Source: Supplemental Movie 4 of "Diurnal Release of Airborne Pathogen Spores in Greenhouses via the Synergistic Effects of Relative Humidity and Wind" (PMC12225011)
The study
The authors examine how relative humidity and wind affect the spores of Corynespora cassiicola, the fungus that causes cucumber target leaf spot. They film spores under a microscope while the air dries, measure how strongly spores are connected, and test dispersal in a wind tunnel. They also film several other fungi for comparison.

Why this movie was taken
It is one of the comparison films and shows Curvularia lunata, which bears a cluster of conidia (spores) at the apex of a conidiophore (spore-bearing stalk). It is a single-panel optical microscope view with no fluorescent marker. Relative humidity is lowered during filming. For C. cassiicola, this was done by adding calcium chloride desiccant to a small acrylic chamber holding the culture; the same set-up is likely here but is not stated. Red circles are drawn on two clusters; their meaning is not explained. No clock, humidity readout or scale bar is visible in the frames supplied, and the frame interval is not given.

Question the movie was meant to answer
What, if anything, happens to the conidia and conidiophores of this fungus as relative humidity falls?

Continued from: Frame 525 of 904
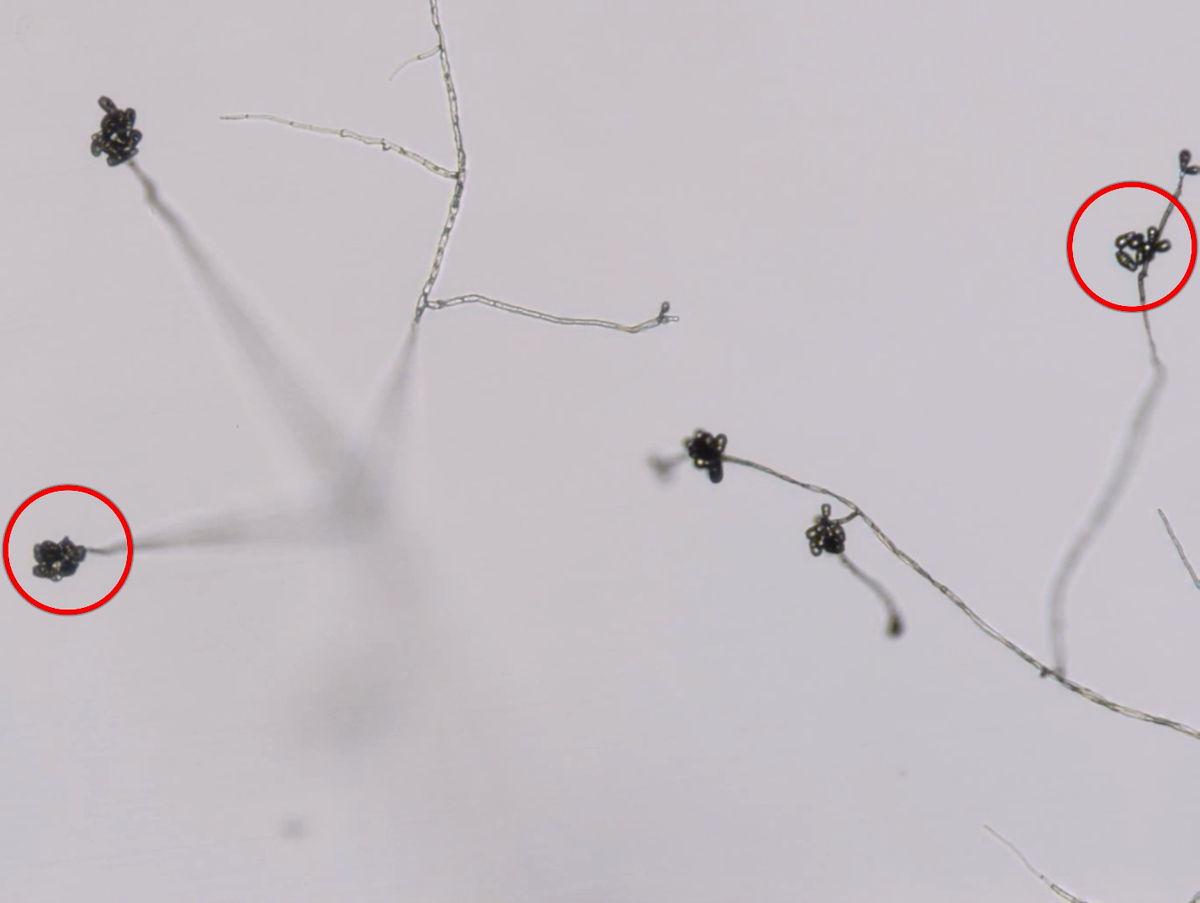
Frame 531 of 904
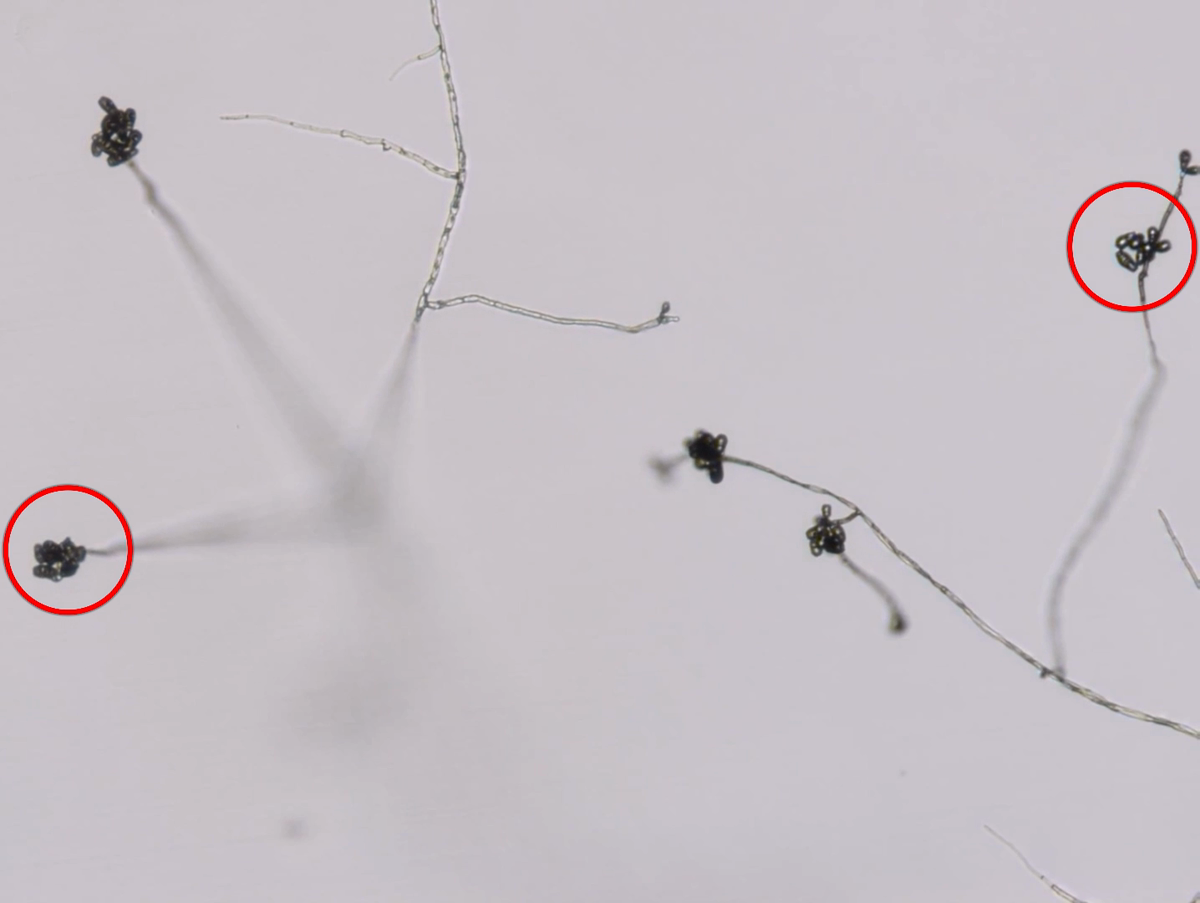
The fungus holds its newly bent shape, and the deformation has nearly stopped. Both circled heads and the central heads keep their resolvable conidia, the stalk below the right circled head stays bowed, and the hypha bearing the central heads keeps its pale and dark stretches. The only hint of continuing movement is the small terminal spore group beyond the lower central head, which creeps very slightly further toward the main hypha while the head itself stays put. Its thin stalk may still be losing the last of its water, or its wall may be yielding slowly after the fast bend, but the step is barely resolvable.

All the structures also shift together briefly and return, as in the earlier shake of the culture or chamber. The bent stalks come back to the same curves and no spore drops, so the bending has not made the attachments fragile enough to fail under this gentle jolt.

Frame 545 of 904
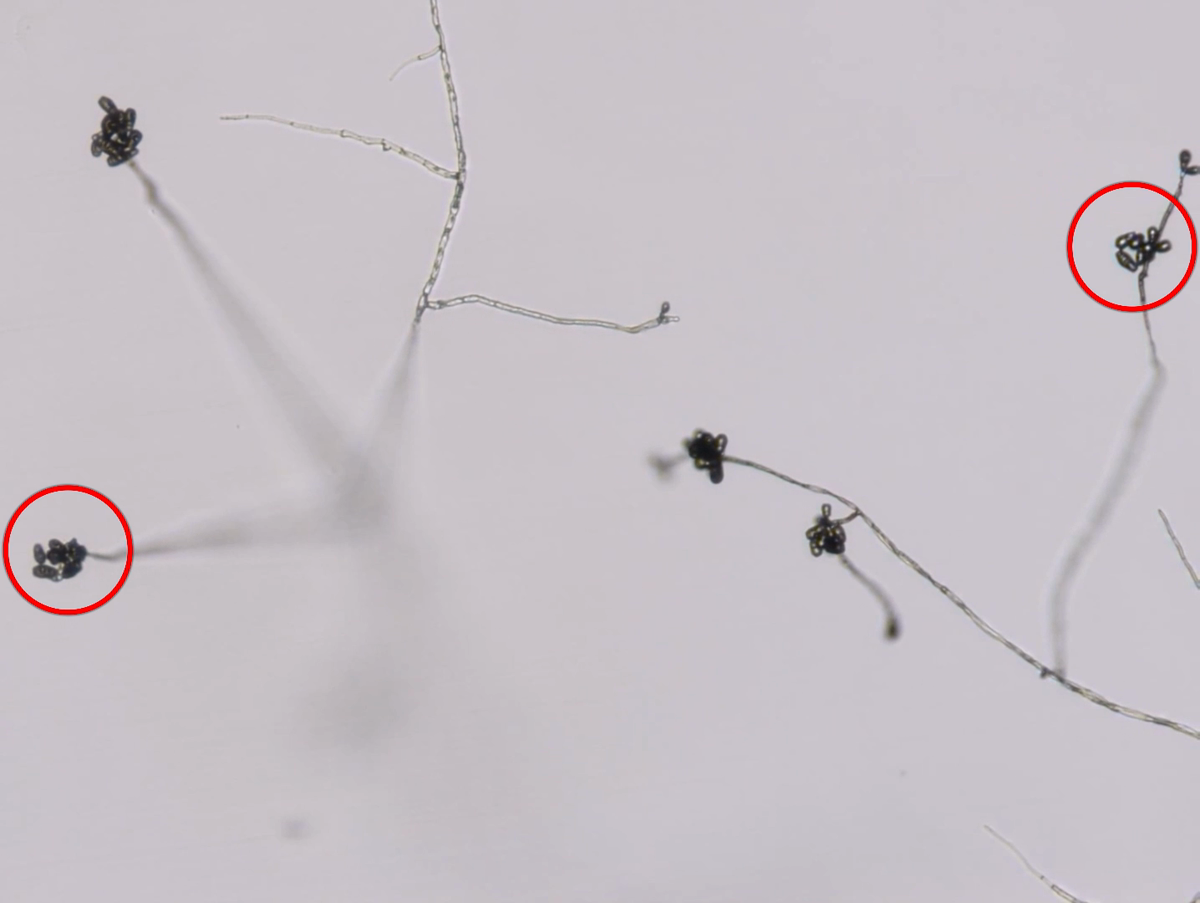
The left circled head abruptly comes apart at its outer side. Within the first two frames of this interval two outer conidia are parted from the main cluster: they stay almost exactly where they were while the core of the head jerks a short way back toward its stalk. Clear gaps appear at once and then barely change. Slow rotation of an intact head would have moved the outer spores with it, so a contact, and probably a spore attachment, has given way under tension from the shrinking stalk. The two outer conidia still touch each other, and one still meets a small bright body next to the core, so they are held in place rather than carried off; a nearby surface could also be holding them.

After this snap the system begins to reverse. The terminal group beyond the lower central head moves back away from the main hypha, the right circled head's stalk straightens slightly, and the upper left head brightens and swells a little.

Several separate structures reversing together points to a small rise in humidity and water re-entering their walls. A single stalk twisting or recoiling elastically could not explain all of them.

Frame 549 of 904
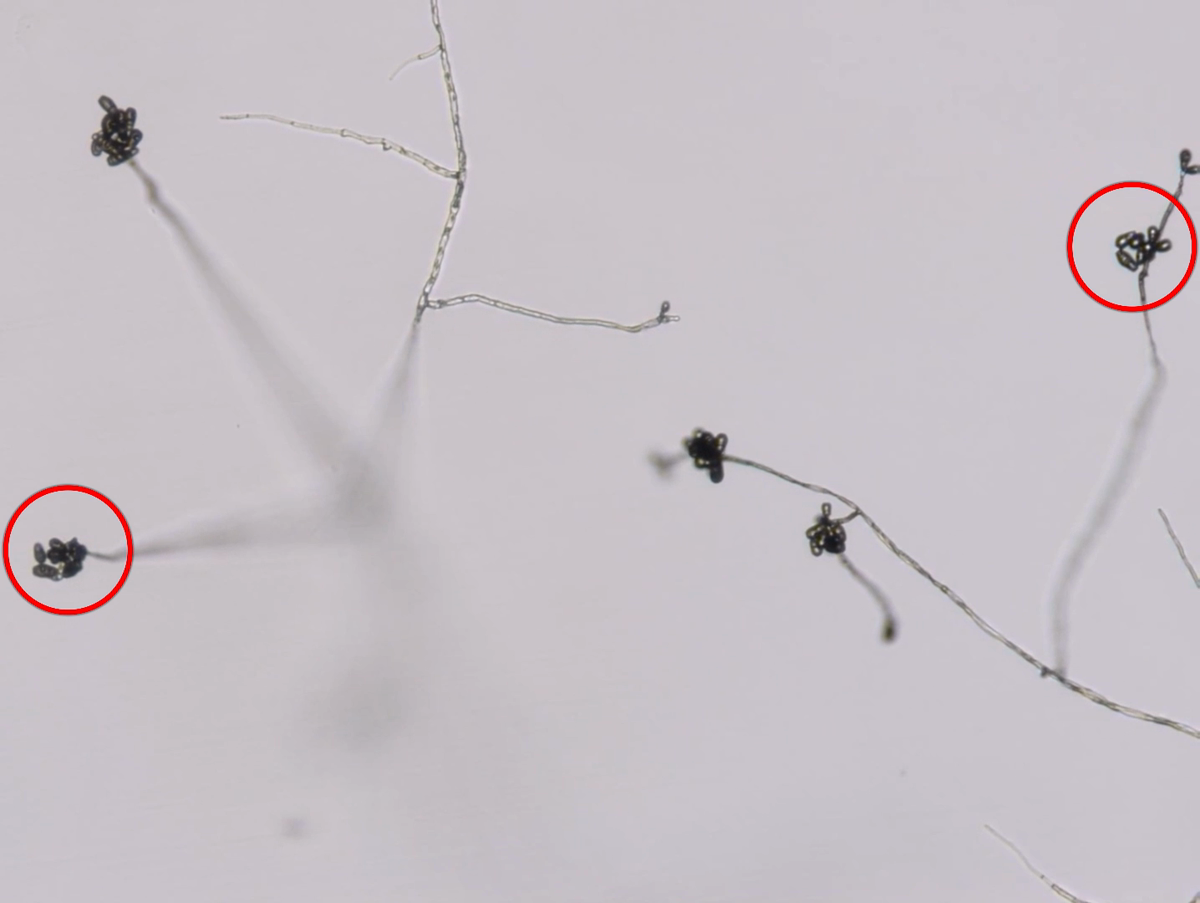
The fungus continues its partial recovery. The small terminal spore group beyond the lower central head moves a little further away from the main hypha, in the same direction as before, while the head at the base of its stalk stays put. In the upper left head the conidia look slightly glossier and fuller over the same few frames. Spores and a stalk in different places are changing together, so the likely cause is shared: the air has probably become slightly moister, and walls that had shrunk are taking water back up. Slow elastic recovery of the stalk alone would not refresh the conidia.

The left circled head does not take part in the recovery. Its outer conidia stay separated from the core and the gap does not close, which supports a broken contact rather than a reversible change of viewing angle.

The whole culture jolts briefly and largely returns partway through, and the parted conidia keep their places through it. They are therefore still held by something, perhaps each other or a nearby surface.

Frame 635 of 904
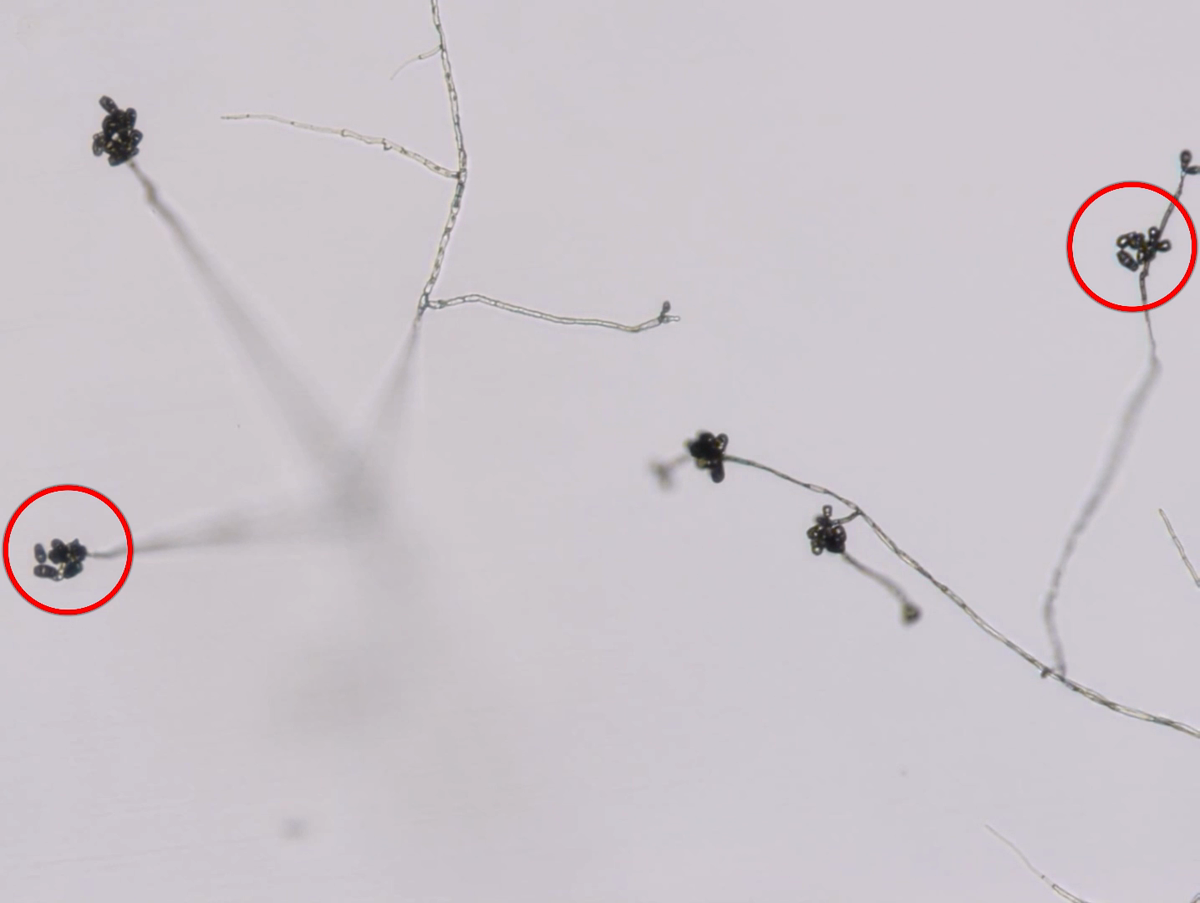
The fungus first recovers further, then dries past its earlier state. Over roughly the first fifth of the interval the terminal group beyond the lower central head swings away from the main hypha, the right circled head's stalk partly straightens, several heads swell slightly, and conidia in the upper left and left circled heads regain smooth, glossy interiors. All of this then reverses: the terminal group swings back, fastest around mid-interval, the conidia dull again, and the right stalk bows more than before and comes into focus near its base, with alternating pale and dark bands along a tube that is probably flattening or twisting.

Stalks and spores reversing twice in step fits air that briefly became moister and then dried again better than one stalk coiling about its axis. It also shows that the bending and darkening are at first partly reversible. The gap in the left circled head is not: it stays open even while its conidia look refreshed, so the contact there has not re-formed.

Late on, the outer lower conidium of the right circled head turns dark, and its end nearest the stalk begins to draw apart from its neighbour, though its other end still touches a second conidium. Its attachment may be failing, but overlap prevents certainty. No conidium leaves the field of view.

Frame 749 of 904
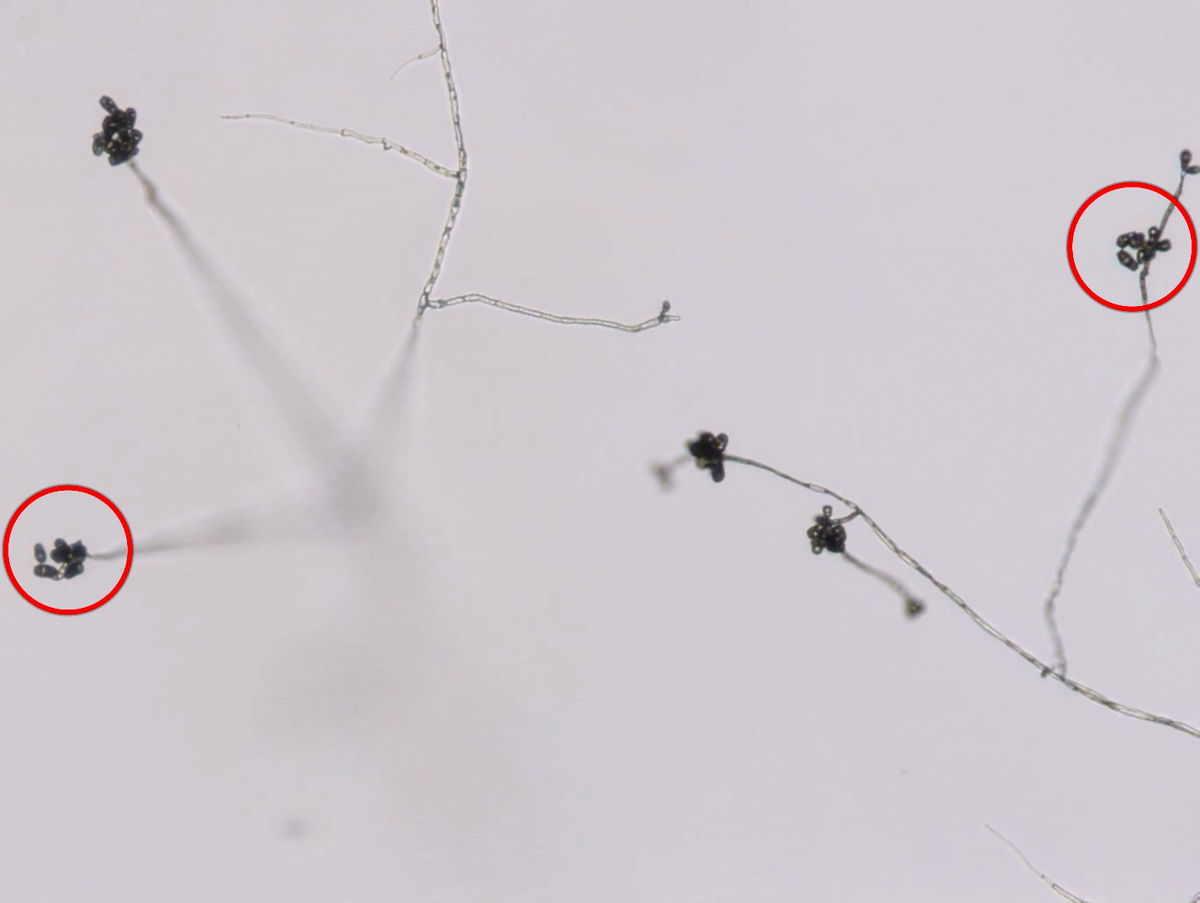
The stalks settle while the spore heads keep opening. The terminal group beyond the lower central head creeps only a little further toward the main hypha, mostly in the first half of the interval, and the right circled head's stalk stays bowed and banded. This slowing is expected if the walls are nearing equilibrium with the air; slow viscoelastic yielding would look similar.

In the left circled head the gap between the outer conidia and the core widens steadily, by about a third, because the core draws away while the outer spores stay put. In the right circled head the upper and side conidia lose their bright interiors one after another, well after the lower outer conidium did, and that conidium becomes more clearly set apart at its stalk end. Neighbouring spores at the same focus changing at different times makes a lighting or focus change an unlikely cause: each conidium probably collapses, or forms internal gas, when its own water loss reaches a limit.

Continued shrinkage of heads and stalks is thus pulling spores from their neighbours slowly, without a further snap. No conidium is carried away, as expected in essentially still air.

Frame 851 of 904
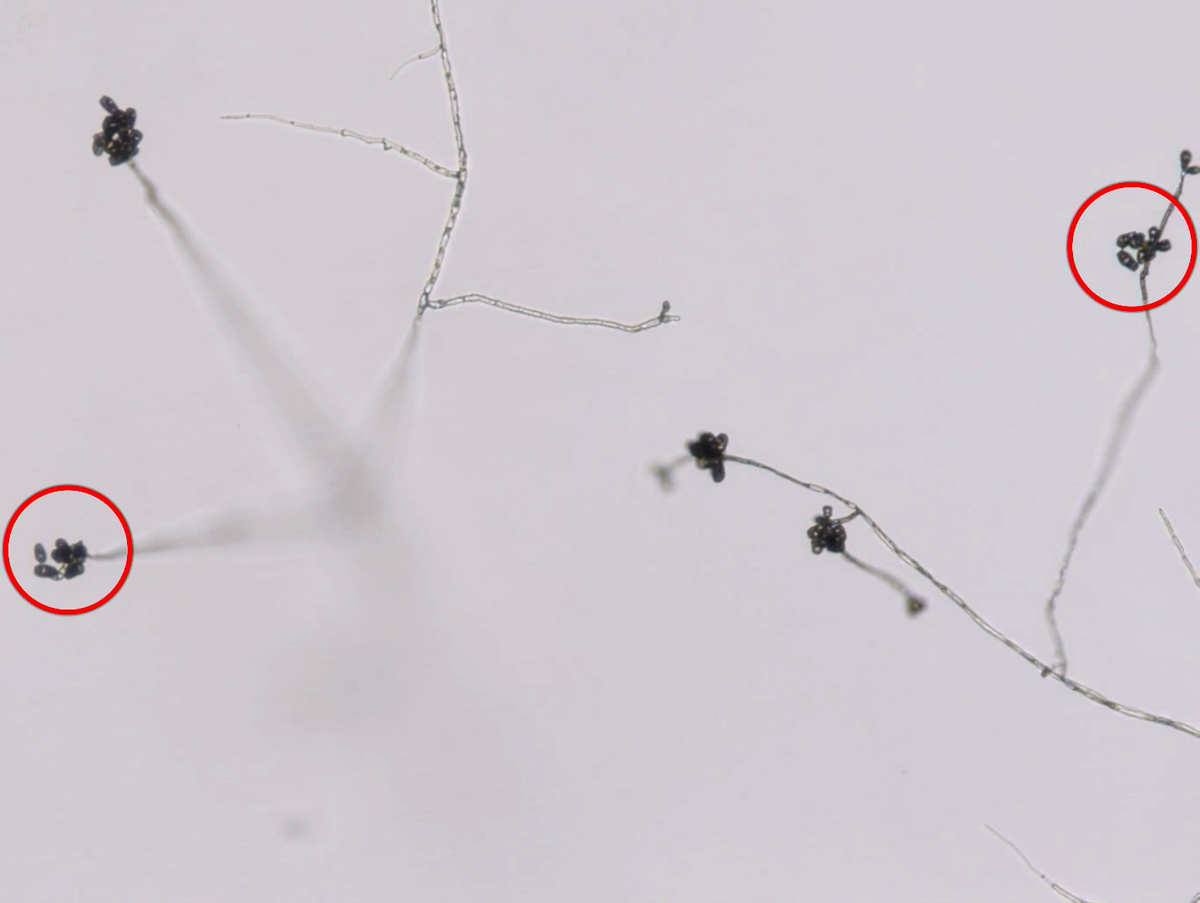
The fungus has almost reached a standstill in its deformed shape. The small terminal spore group beyond the lower central head, the most mobile structure until now, moves by a barely resolvable amount toward the main hypha and does not reverse again. The right circled head's stalk stays bowed and banded, and the hyphae keep their pale and dark stretches. Both circled heads open only slightly further: the gap in the left one grows very little, and the outer lower conidium of the right one stays set apart at its stalk end.

This plateau supports the earlier reading that the walls are nearing equilibrium with the air. The stalks could instead have become too stiff to bend further while still losing a little water, and without a humidity readout the film cannot tell these apart.

The parted conidia stay where they are, touching a neighbour at one end. In nearly still air, losing a contact with the head is evidently not enough to carry a spore away; something else, most likely airflow, would have to remove it.

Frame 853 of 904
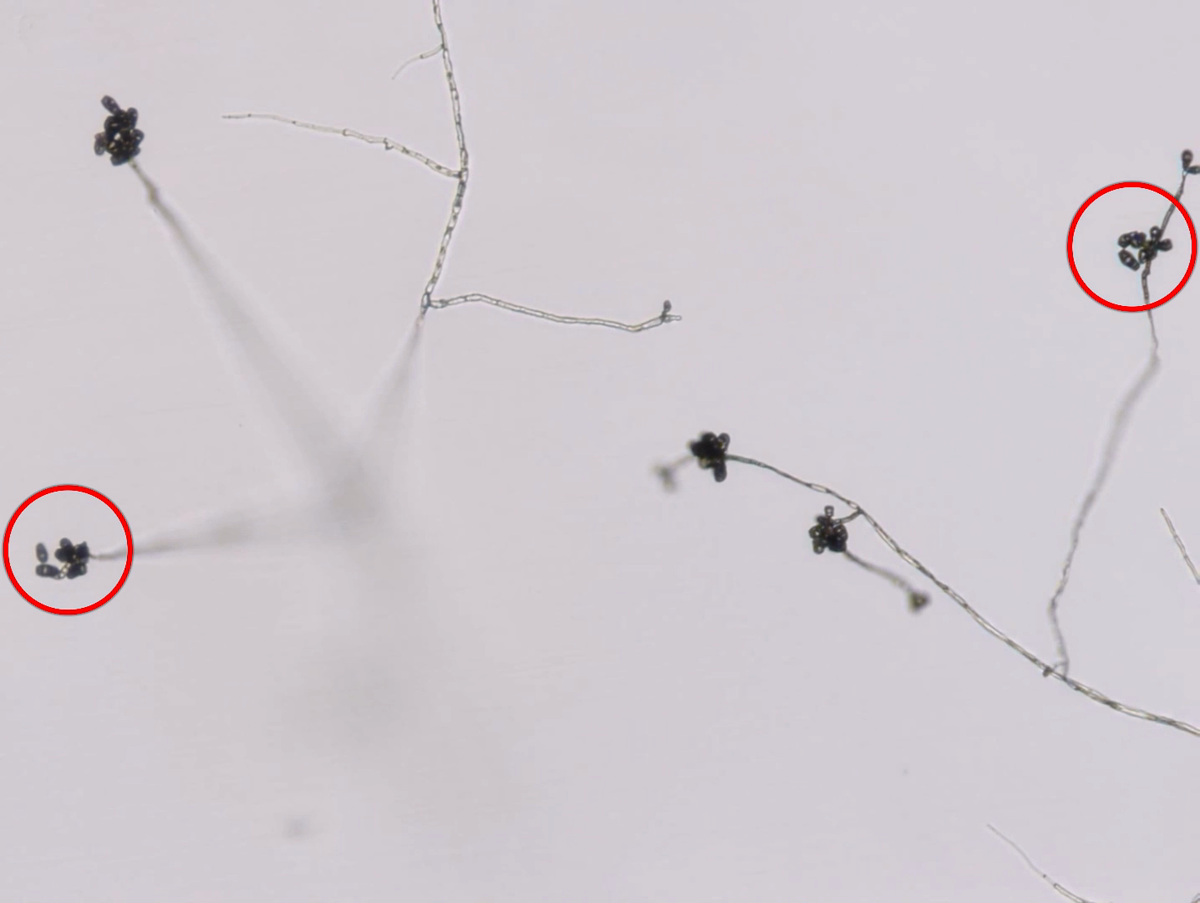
The fungus makes one small, abrupt adjustment. In this two-frame interval the whole culture shifts sideways, and on top of that shift the terminal spore group beyond the lower central head steps slightly toward the main hypha. The core of the left circled head moves further from its outer conidia, widening the gap by about a quarter. Several heads also become very slightly smaller in outline at the same moment.

A shake alone could have jolted strained, unevenly dried stalks and let them release a little stored tension. But many separate parts taking the same step at once, all in the direction they had been creeping, would also be expected if the recording paused here and slow drying carried on unseen. The frames cannot separate these, so the suddenness should not be read as a mechanical event in the fungus.

The left circled head's outer conidia keep touching each other through the step, and no spore is carried away.

